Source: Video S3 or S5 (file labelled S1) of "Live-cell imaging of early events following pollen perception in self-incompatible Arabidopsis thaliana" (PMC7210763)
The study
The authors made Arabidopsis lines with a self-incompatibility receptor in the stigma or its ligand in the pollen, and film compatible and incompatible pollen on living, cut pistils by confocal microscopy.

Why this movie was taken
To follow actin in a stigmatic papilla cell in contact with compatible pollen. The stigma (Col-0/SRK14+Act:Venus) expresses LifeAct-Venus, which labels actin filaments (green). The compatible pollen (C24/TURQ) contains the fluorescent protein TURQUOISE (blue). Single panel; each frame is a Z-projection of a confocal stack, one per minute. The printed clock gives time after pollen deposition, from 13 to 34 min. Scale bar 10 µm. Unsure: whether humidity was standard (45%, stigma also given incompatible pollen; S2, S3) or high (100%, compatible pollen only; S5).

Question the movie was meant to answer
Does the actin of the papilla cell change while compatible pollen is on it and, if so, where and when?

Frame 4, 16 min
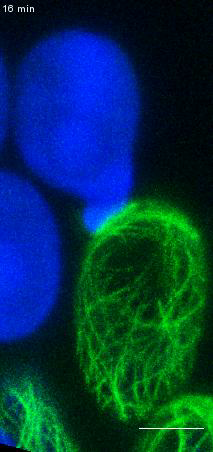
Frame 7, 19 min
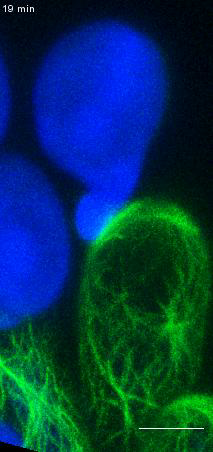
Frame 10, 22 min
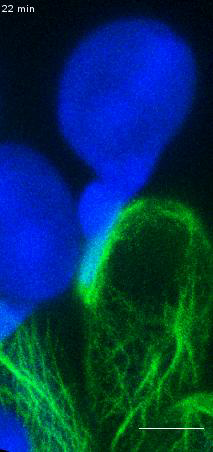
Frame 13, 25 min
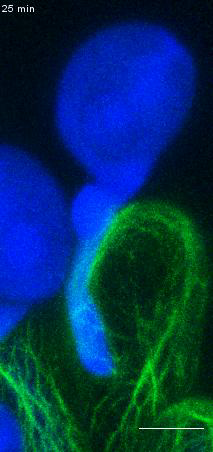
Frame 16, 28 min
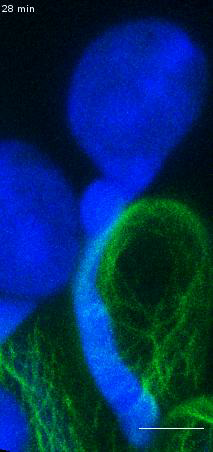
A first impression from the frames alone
Papilla actin leads the tube during slow entry, then is left behind when growth speeds up. Seen: from 20 to 22 min the LifeAct-Venus band runs 2-3 µm past the visible tip, in flank cortex that was dim at 19 min. It forms a collar at 23 min, thins to a rim at 24 min and is almost absent at the tip at 25 min, while the layer along the neck persists. Over the same minutes the tube speeds up to about 4-5.5 µm per minute. Inference: actin may serve penetration (local secretion, cortical reinforcement) rather than accompany tip growth throughout. Signal ahead of the tip is harder to explain by direct squeezing of cytoplasm, but wall stress or an out-of-focus tip could also reach ahead. One papilla only.

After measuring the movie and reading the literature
Stigma actin briefly runs ahead of pollen tube
In one filmed stigma cell, the actin label formed a bright cap reaching about 2 micrometres beyond the visible tip of an entering pollen tube for about three minutes and then faded while the tube kept growing fast; a second cell showed only a weak version.

What could not be tested comes first: no cytosolic control, no unprojected stacks and no perturbation exist in this set, only two tubes could be measured, and the images of Figs S2, S5 and S6 were not viewed before the calls ran out.

A compatible pollen tube entering an Arabidopsis stigma cell grows inside that cell's wall, and the cell gathers actin at the contact. In 1 of 2 measured tubes the actin label clearly ran ahead of the visible tip. After removing spill of the pollen colour, the actin edge is level with the tip at 19 min, 1.5-2.5 um beyond it at 21 min, 2.3-3.1 at 22, 1.5-2.0 at 23, and near zero by 24-25 min. In the same frames the excess in front of the tip is about twice that on the flank just behind (96/48, 122/57, 56/28), then falls to 9/17 at 25 min. Bleaching is only some 6-7% over 22-25 min.

Several measurements go against the first reader's wording. The lead is absent or unclear at 0.6 um/min and equal to the flank at 20 min (70/75); it appears while the tube accelerates, and a collar remains after a 4.5 um step. The flank behind the tip fades in parallel, so the loss is not confined to the tip. One edge measure again shows 1.1 um ahead at 26 min, and the half-edge shrinks more slowly than the intensity.

The second tube (file s3) gives only a small excess ahead of the tip at 21-24 min, with the peak still behind the blue edge. Its numbers show no fall at speed: green ahead of the tip is 68 at 25 min and 113 at 26 min, at 4.7 um/min, where it meets bundles. By eye there is a hook at 24 min and a plain tip at 25. A third tube is only suggestive. One incompatible grain showed no clear cap by eye.

Channel delay should grow with speed, and the lead shrinks. A hidden or dim tip is unlikely but possible. The main rival is cytoplasm wedged passively ahead of the tip; it remains open.

By appearance the cell is the one in Fig. 7A, at high humidity. The paper reports actin focalization along the tube path and, separately, slow then fast growth. What is left as new is the position of the actin edge relative to the tip and its later fall, seen clearly in one tube. Cause and purpose are untested; a role in penetration is not shown.

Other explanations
A. Passive cytoplasm wedge between wall and vacuole ahead of the tip, summed by projection (about 38%). For: large vacuole behind the flank, diffuse band, no free-reporter control; the tube also changes course and moves into the cell face after 23 min, which could remove the wedge. Against: the excess falls 122 to 9 while the tube pushes on. Open.
B. Tip hidden at another depth or too dim (about 12%). For: blue is fainter in the narrow neck at 21-23 min. Against: stacks covered the whole volume at 1 um steps; a dimmer threshold still leaves 1.5-2.3 um.
C. Sequential-channel lag (about 3%). Sequential mode was used. Against: a 2 um lead at 3.4 um/min needs about 35 s, and the offset should grow with speed but shrinks.
D. Bleed-through, bleaching or saturation (about 2%): subtracted, too small, or absent.

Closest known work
Nearest, opened: PMC7210763 (the source). Same: actin focalization at contact and along the path, and biphasic growth. Left as new: the measured position of the actin edge relative to the tip (about 2 um ahead at 21-23 min) and its later fall, in one tube.
PMC7462616, Riglet 2020 (opened at keyword passages): wall mechanics of the papilla affect tube rate and path; microtubules, not actin.
PMC13081707 (opened at keyword passages): commentary on FERONIA, ADF3 and actin at the contact site in hydration; no tube-tip position.
Not opened: PMC2435237, Hardham 2008 (abstract opening; described in the source, a check, as actin focalization round a microneedle contact); PMC3873414 and PMC12148235 (abstract openings only); Iwano 2007 (cited in the source, not returned by search).

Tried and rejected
Bleed-through (subtracted; lead remains). Bleaching (about 6-7% over 22-25 min, versus more than half lost at the tip). Uniform shell thickness (tip about twice flank at 21-23 min, but equal at 20). Channel lag (wrong dependence on speed). A simple inverse link between actin and speed: rejected, since there is no lead at 0.6 um/min, a collar after a 4.5 um step, and bright actin at the tip at 4.7 um/min in file s3. A tip-only loss: rejected, since the flank just behind fades in parallel. Files s4 and s6 were not measured.

